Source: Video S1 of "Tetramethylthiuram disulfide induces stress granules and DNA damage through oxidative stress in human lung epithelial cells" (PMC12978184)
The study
The authors expose cultured A549 human lung epithelial cells to TMTD, a rubber vulcanization accelerator and fungicide, and test its effects on cell viability and on several cellular stress responses.

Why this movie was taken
It belongs to the live-imaging time course of TMTD exposure. The cells are A549 with GFP knocked in by CRISPR/Cas9 to tag endogenous G3BP1 (green), a protein used as a reporter of stress granules, which are cytoplasmic assemblies of RNA and protein. The treatment described for this experiment is 10 µg/mL TMTD at 37 °C and 5% CO2, imaged by fluorescence microscopy. Single green-channel field, with no labels, clock or scale bar visible in the frames supplied. The accompanying figure covers 40 min of treatment; the movie's exact time span, frame interval and moment of TMTD addition are not stated.

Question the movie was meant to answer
Does the distribution of G3BP1-GFP in the cells change during TMTD exposure, and if so, when and in how many cells?

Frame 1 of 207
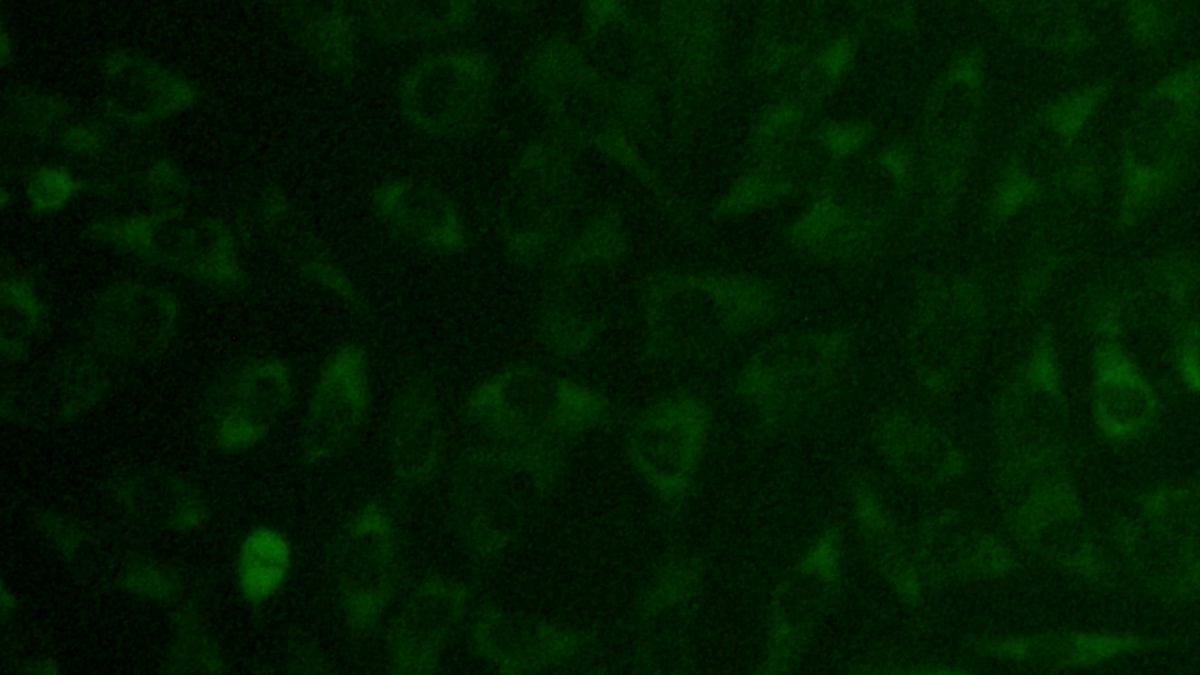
These A549 cells are an adherent epithelial line derived from human alveolar adenocarcinoma, and their own G3BP1 carries GFP, so the signal reports the protein near its natural level. G3BP1 is an RNA-binding protein that normally stays dispersed in the cytoplasm. Work in other stressed cells shows that when translation initiation stalls, often through eIF2α phosphorylation, polysomes release their mRNA. G3BP1 then binds the exposed RNA and its dimers crosslink it into condensates, the stress granules. TMTD is a thiol-reactive disulfide, so it could plausibly trigger this through oxidative or protein-folding stress; the experiment asks whether and when G3BP1 relocates.

At this point the cells appear unstressed by this measure. G3BP1 is smooth through the cytoplasm and largely excluded from nuclei, which stand out as dark ovals, and it looks strongest beside the nucleus and at the cell poles, probably because the cell is thickest there. I see no distinct granules, though very small ones could be lost in this dim signal. Most cells are spread or spindle-shaped. One bright, rounded cell has a dark band across its middle, probably a metaphase plate excluding G3BP1; rounding would also explain its brightness. The frame cannot show whether TMTD is already present.

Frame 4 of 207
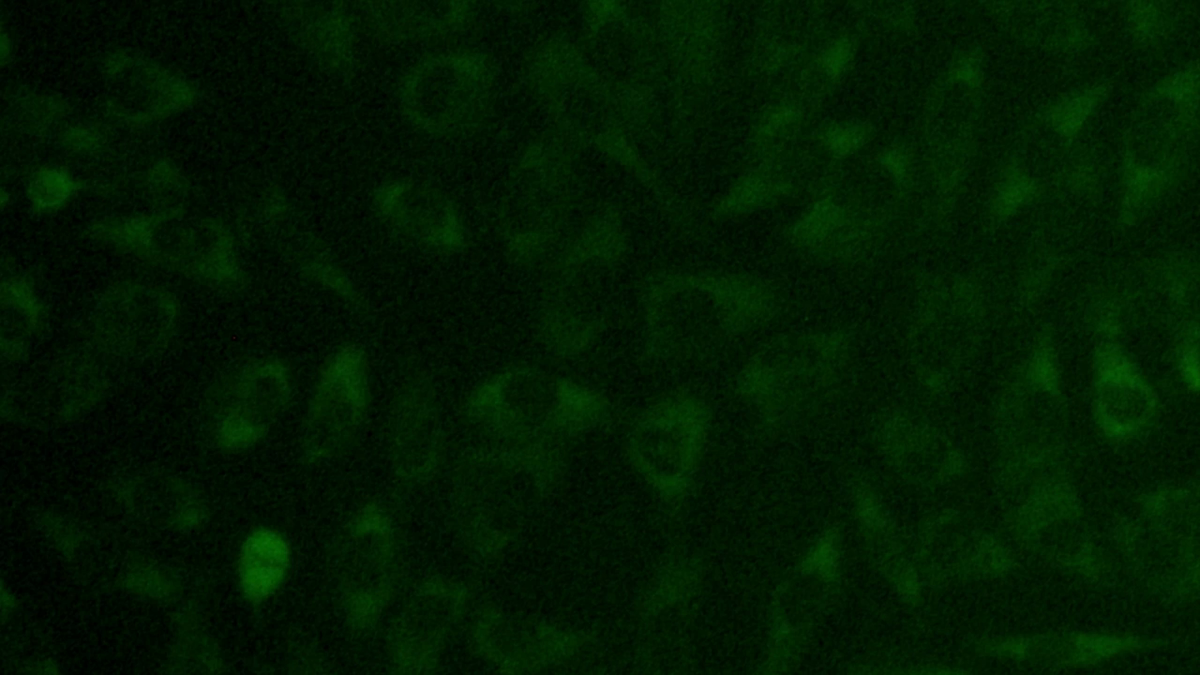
G3BP1 stays dispersed through the cytoplasm of these A549 cells, with no puncta in any cell, but this stretch adds no new biological time. Down to fine cytoplasmic texture it repeats the opening image, so it is one time point held on screen. It therefore cannot tell whether TMTD is absent, or present but not yet releasing enough mRNA from polysomes to drive G3BP1 into visible granules. It serves as the baseline: smooth G3BP1 around dark nuclei and toward the cell poles.

The rounded cell has a single dark band across its middle, clearly dimmer than the cytoplasm on either side. That fits a metaphase plate seen edge-on, with chromosomes excluding G3BP1. A held image cannot show whether the plate is stable, and without a DNA marker the mitotic reading remains probable rather than certain.

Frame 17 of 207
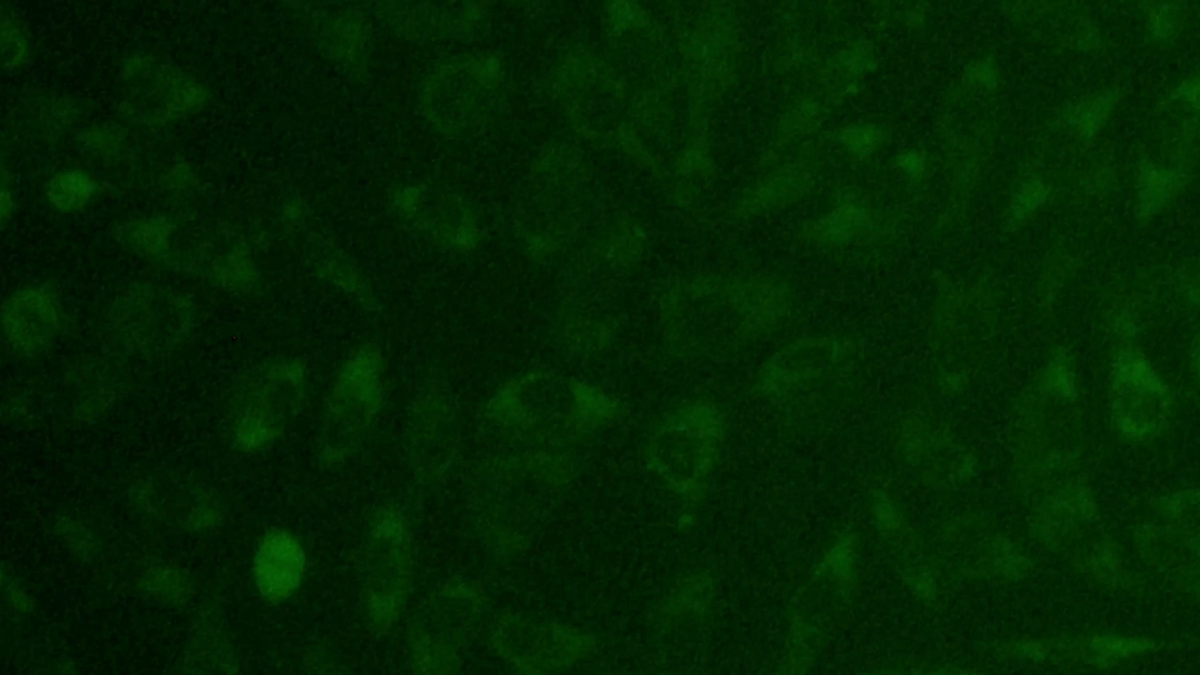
G3BP1 remains mostly dispersed in the cytoplasm, so these A549 cells show no widespread stress-granule assembly yet. Nuclei stay dark, and the perinuclear and polar signal is still largely smooth. A few small bright specks now appear, including one just beyond the pole of a central cell and a few among the crowded cells nearby. They could be early condensates, but they are too few and too poorly tied to cell bodies to separate from debris or cell-edge fragments.

The cells all shift together by about the same amount, which means the dish or stage moved rather than the cells migrating. This could accompany TMTD addition, though the movie does not show it. The signal also rises between cells, so it does not indicate more G3BP1.

The rounded cell keeps its dark midline band at the same angle, but fainter than before, and it has not divided. The plate may have begun to tilt, or the raised background and softer focus may be washing the band out. Either way it is still one band, so anaphase is not shown.

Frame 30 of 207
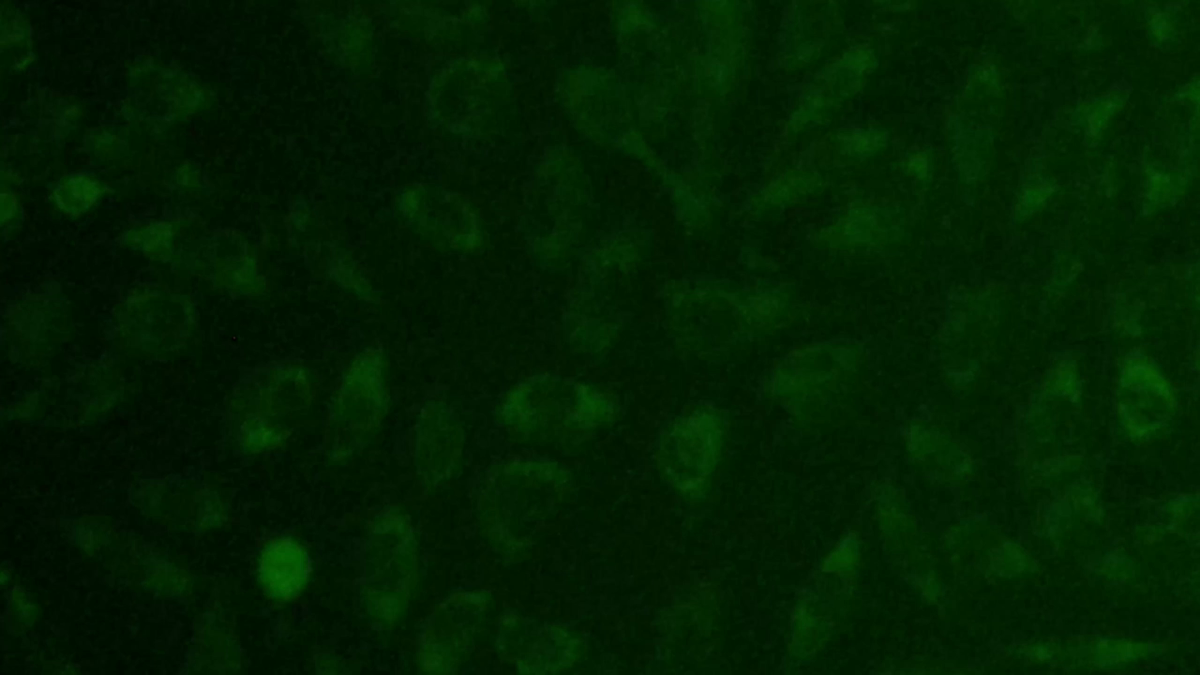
G3BP1 is still dispersed in the cytoplasm of these A549 cells, with no stress-granule assembly visible. The protein forms smooth perinuclear and polar pools around darker nuclei, and no cell has traded its diffuse signal for puncta. If TMTD is already present, it has not yet driven condensation that can be detected here.

The isolated specks from the last note, including the one beyond the central cell's pole, are no longer visible, so they were probably debris or cell fragments rather than early condensates.

Many cells now have clearer outlines, and several look more compact. A faint broad cell among the crowded ones, for instance, loses its jagged edges and becomes smoother. Slight retraction is probable, because fine texture is softer here than before and blur alone should not draw an edge inward. A focus change accompanies it, though, so its extent is uncertain.

The rounded cell is now nearer a circle, and a faint dark band still crosses its middle. No cleavage furrow has formed. A metaphase plate remains the likelier reading, although a rounded, detaching cell cannot be excluded without a DNA marker.

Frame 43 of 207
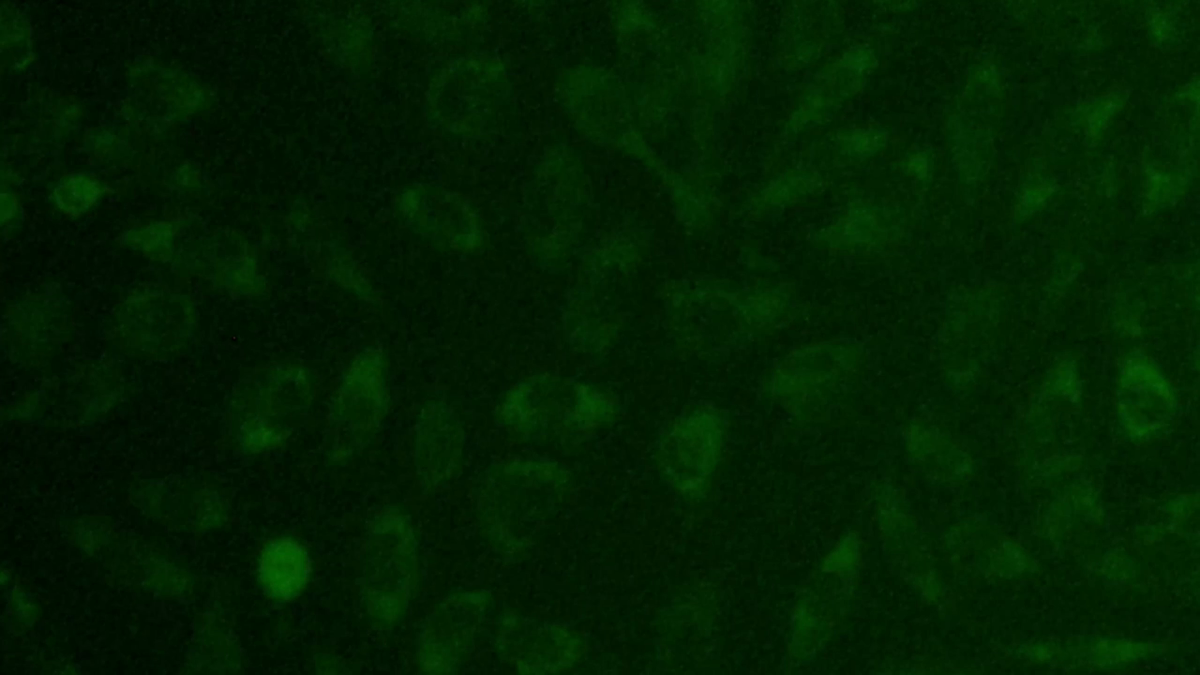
G3BP1 stays dispersed in the cytoplasm of these A549 cells, and this interval adds no new time point. The smooth perinuclear and polar pools, the dark nuclei and even the fine texture repeat the previous image, so it is being held on screen. The stillness therefore does not show that TMTD is without effect, nor that the cells have stopped retracting. It confirms only that, at this time point, no cell holds detectable G3BP1 foci.

The rounded cell remains bright and compact with no furrow. A faint dark midline crosses it throughout, in the same place as the band seen from the start. That keeps a metaphase plate the most plausible reading, with the plate tilted or partly out of focus, though the contrast is weak.

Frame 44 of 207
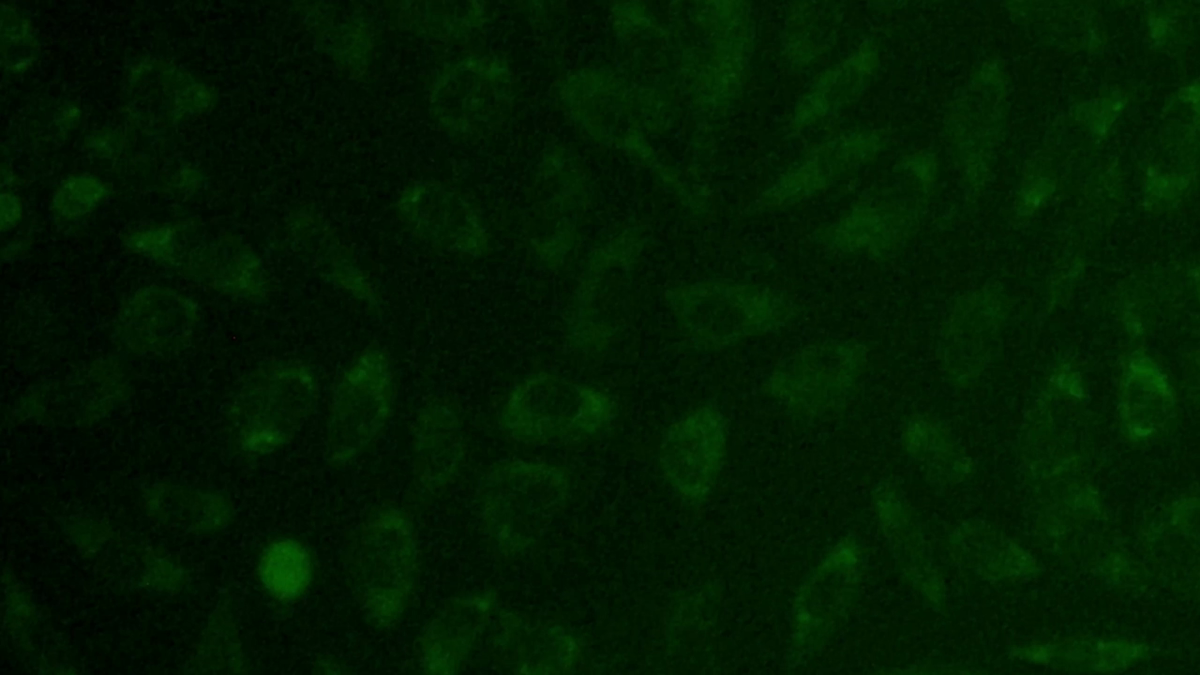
G3BP1 is probably starting to condense in a few of these A549 cells, the first plausible sign of stress-granule assembly. In the elongated cell left of centre the bright pool along one edge breaks into spots. In its neighbour small foci line the outer edge and the patch beside the nucleus sharpens, and a few foci appear around one nuclear pole of the ringed cell above centre. Most cells still hold smooth perinuclear and polar pools. If these spots are stress granules, mRNA has begun to leave polysomes in the earliest responders.

The whole field also looks sharper after a single frame step, because a new time point replaces a held one and focus has probably changed. Sharper focus could reveal spots that were already there. It is less likely to create them, since these same cells looked smooth in the opening image, before the field softened.

Some cell bodies look narrower, including the smooth spindle-shaped cell at centre, which fits continuing retraction.

The rounded cell has lost its visible midline band and shows no furrow. A plate turned face-on or out of focus would do this, so metaphase is neither supported nor excluded.

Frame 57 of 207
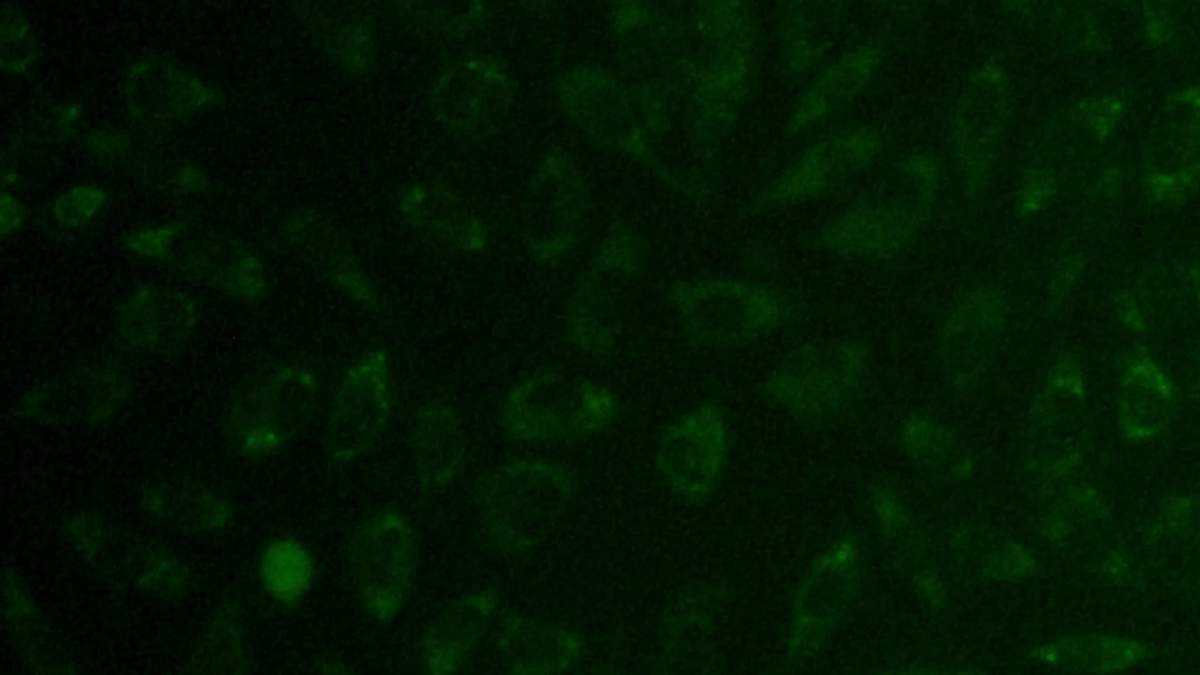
G3BP1 condensation is becoming clearer and reaching more of these A549 cells, which strengthens the case for early stress-granule assembly. Smooth perinuclear and polar pools are breaking into small bright spots, and detectable foci across the field nearly double. They are clearest along the edge of the elongated cell left of centre, in the bright patches beside its neighbour's nucleus, and in the flat spindle cell near the lower edge. The spots lie within cytoplasm and outside nuclei, unlike the earlier stray specks, and appear while cells largely hold position. Sharper focus may help reveal them, but would not readily explain smooth patches resolving into separate foci.

If these are stress granules, mRNA leaving polysomes has probably begun to exceed the threshold for G3BP1–RNA crosslinking. Diffuse signal between foci looks dimmer in some cells, fitting recruitment, though the background also fell.

The response is uneven: several broad and spindle-shaped cells remain smooth, as does the rounded cell. The flat spindle cell also draws in its ends as its foci appear, so retraction and condensation can occur in the same cell.

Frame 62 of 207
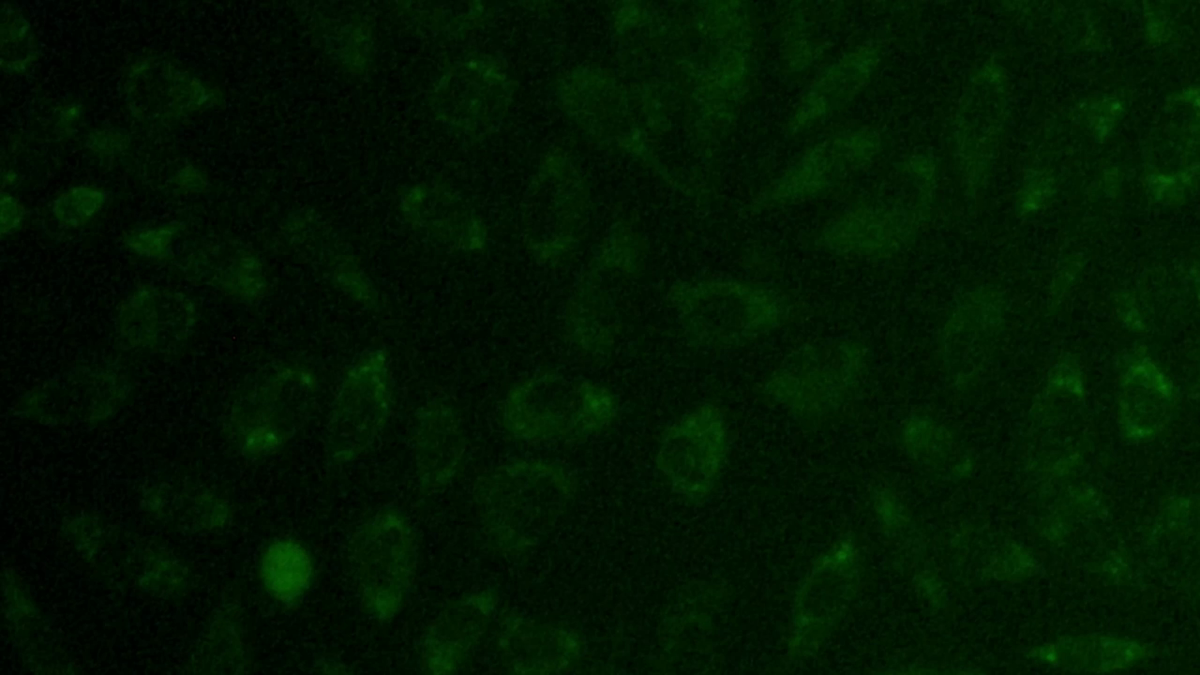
The G3BP1 foci do not change here because this stretch repeats one time point, so it says nothing about whether condensation has paused. The same spots sit along the edge of the elongated cell left of centre, beside its neighbour's nucleus and in the flat spindle cell, and similar foci lie at one pole of two other cells. Even the fine cytoplasmic texture is unchanged. Their apparent fixity therefore cannot be used to separate cell-associated assemblies from debris; their place within the cytoplasm is the better evidence.

Stress granules seen in other cells usually enlarge by recruiting more G3BP1 and mRNA and by fusing, and neither could show in a held image. The foci remain candidate granules. The broad cells nearby and the rounded cell are still smooth, so the response is confined to a subset at this time point.

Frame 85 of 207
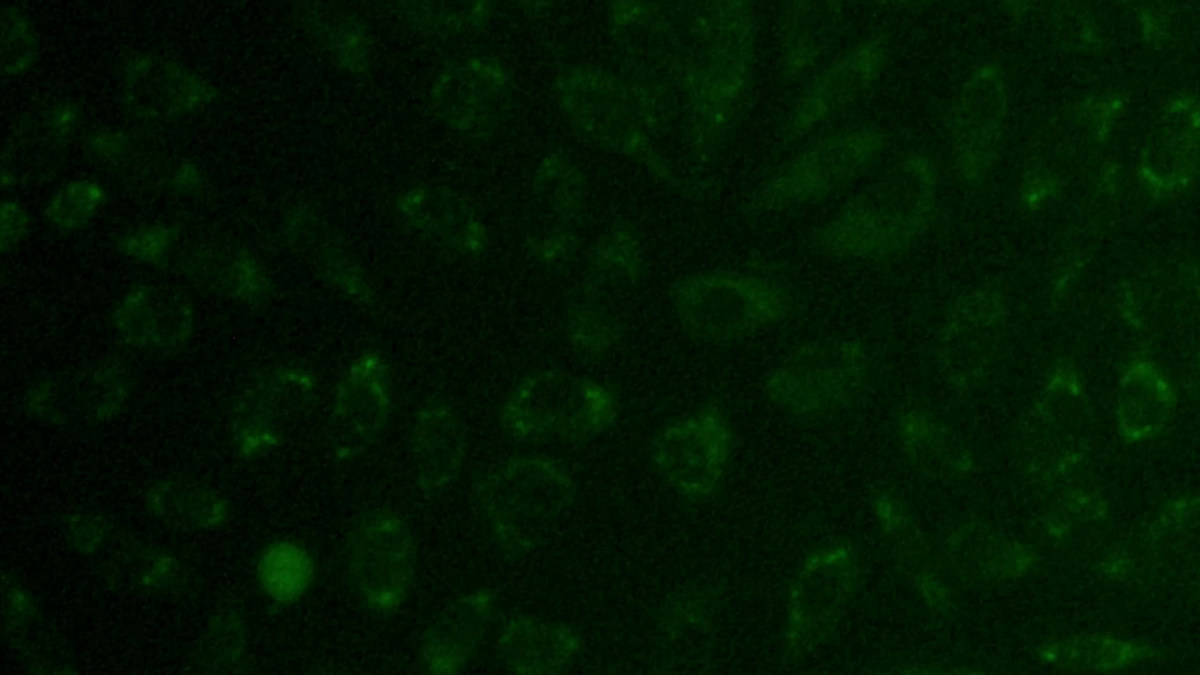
G3BP1 condensation is spreading and becoming more distinct in these A549 cells, which strengthens the stress-granule reading. In the elongated cell left of centre and its neighbour, patches near the nucleus sharpen into compact foci while the cytoplasm between them dims, as expected if G3BP1 moves from the diffuse pool into assemblies. The two central cells that had mostly smooth perinuclear rings now carry beaded foci around their nuclei, and the elongated cell at lower right has foci along one edge. More mRNA has probably left polysomes in these cells, but translation is not measured here.

The change comes in two steps, with identical images between them, and most of the new foci arrive in the first.

Several broad cells and the rounded cell remain smooth. Mitotic cells are reported to resist granule assembly, but this one's mitotic state is unproven. One faint cell at the sparse margin loses its pointed process, probably by retracting, while its G3BP1 gathers into patches at either end of the cell.

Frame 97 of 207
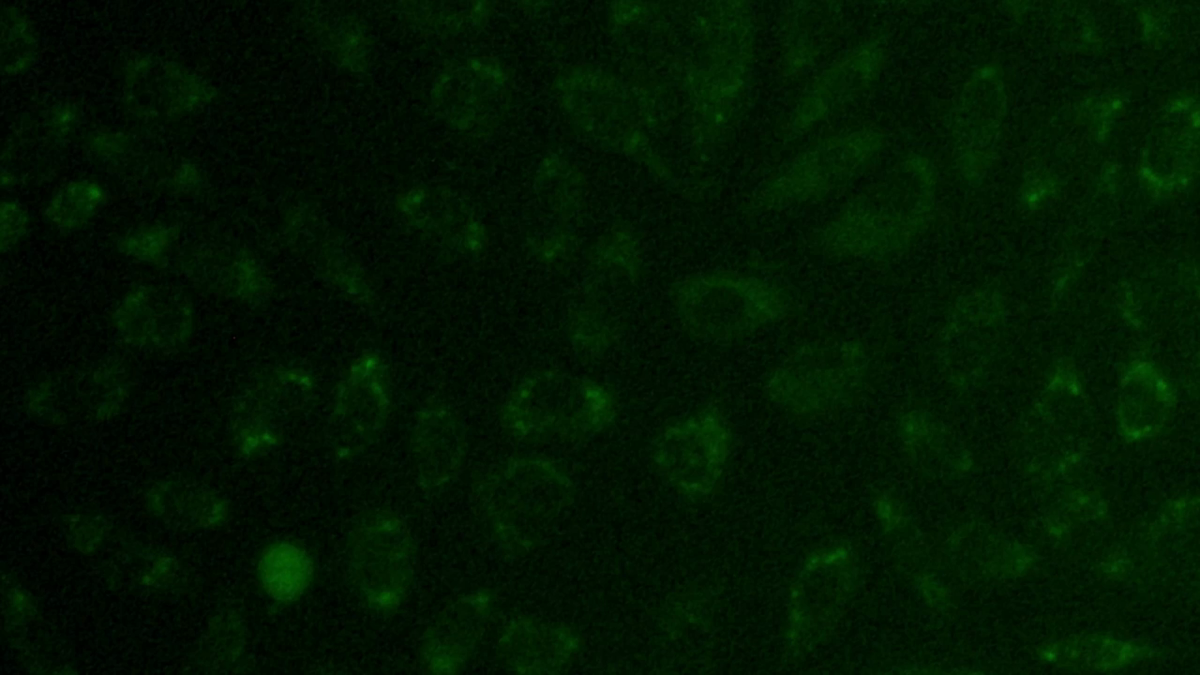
G3BP1 does not visibly redistribute over this interval. The beaded foci around the central nuclei and along the edges of the elongated cells keep the same positions, sizes and brightness, and no smooth cell gains foci. The match is so close, even in fine cytoplasmic texture, that this is probably one time point held on screen, as in the earlier still stretch. It therefore does not show that condensation has reached a plateau. Live granules would be expected to jitter and sometimes fuse even if their total G3BP1 were constant.

The A549 population remains mixed: some cells carry distinct candidate stress granules, while several broad and spindle-shaped cells and the rounded cell keep diffuse G3BP1. Cells may differ in TMTD uptake, in thiol-buffering capacity such as glutathione, or in how much mRNA has left polysomes, but this movie measures none of these.

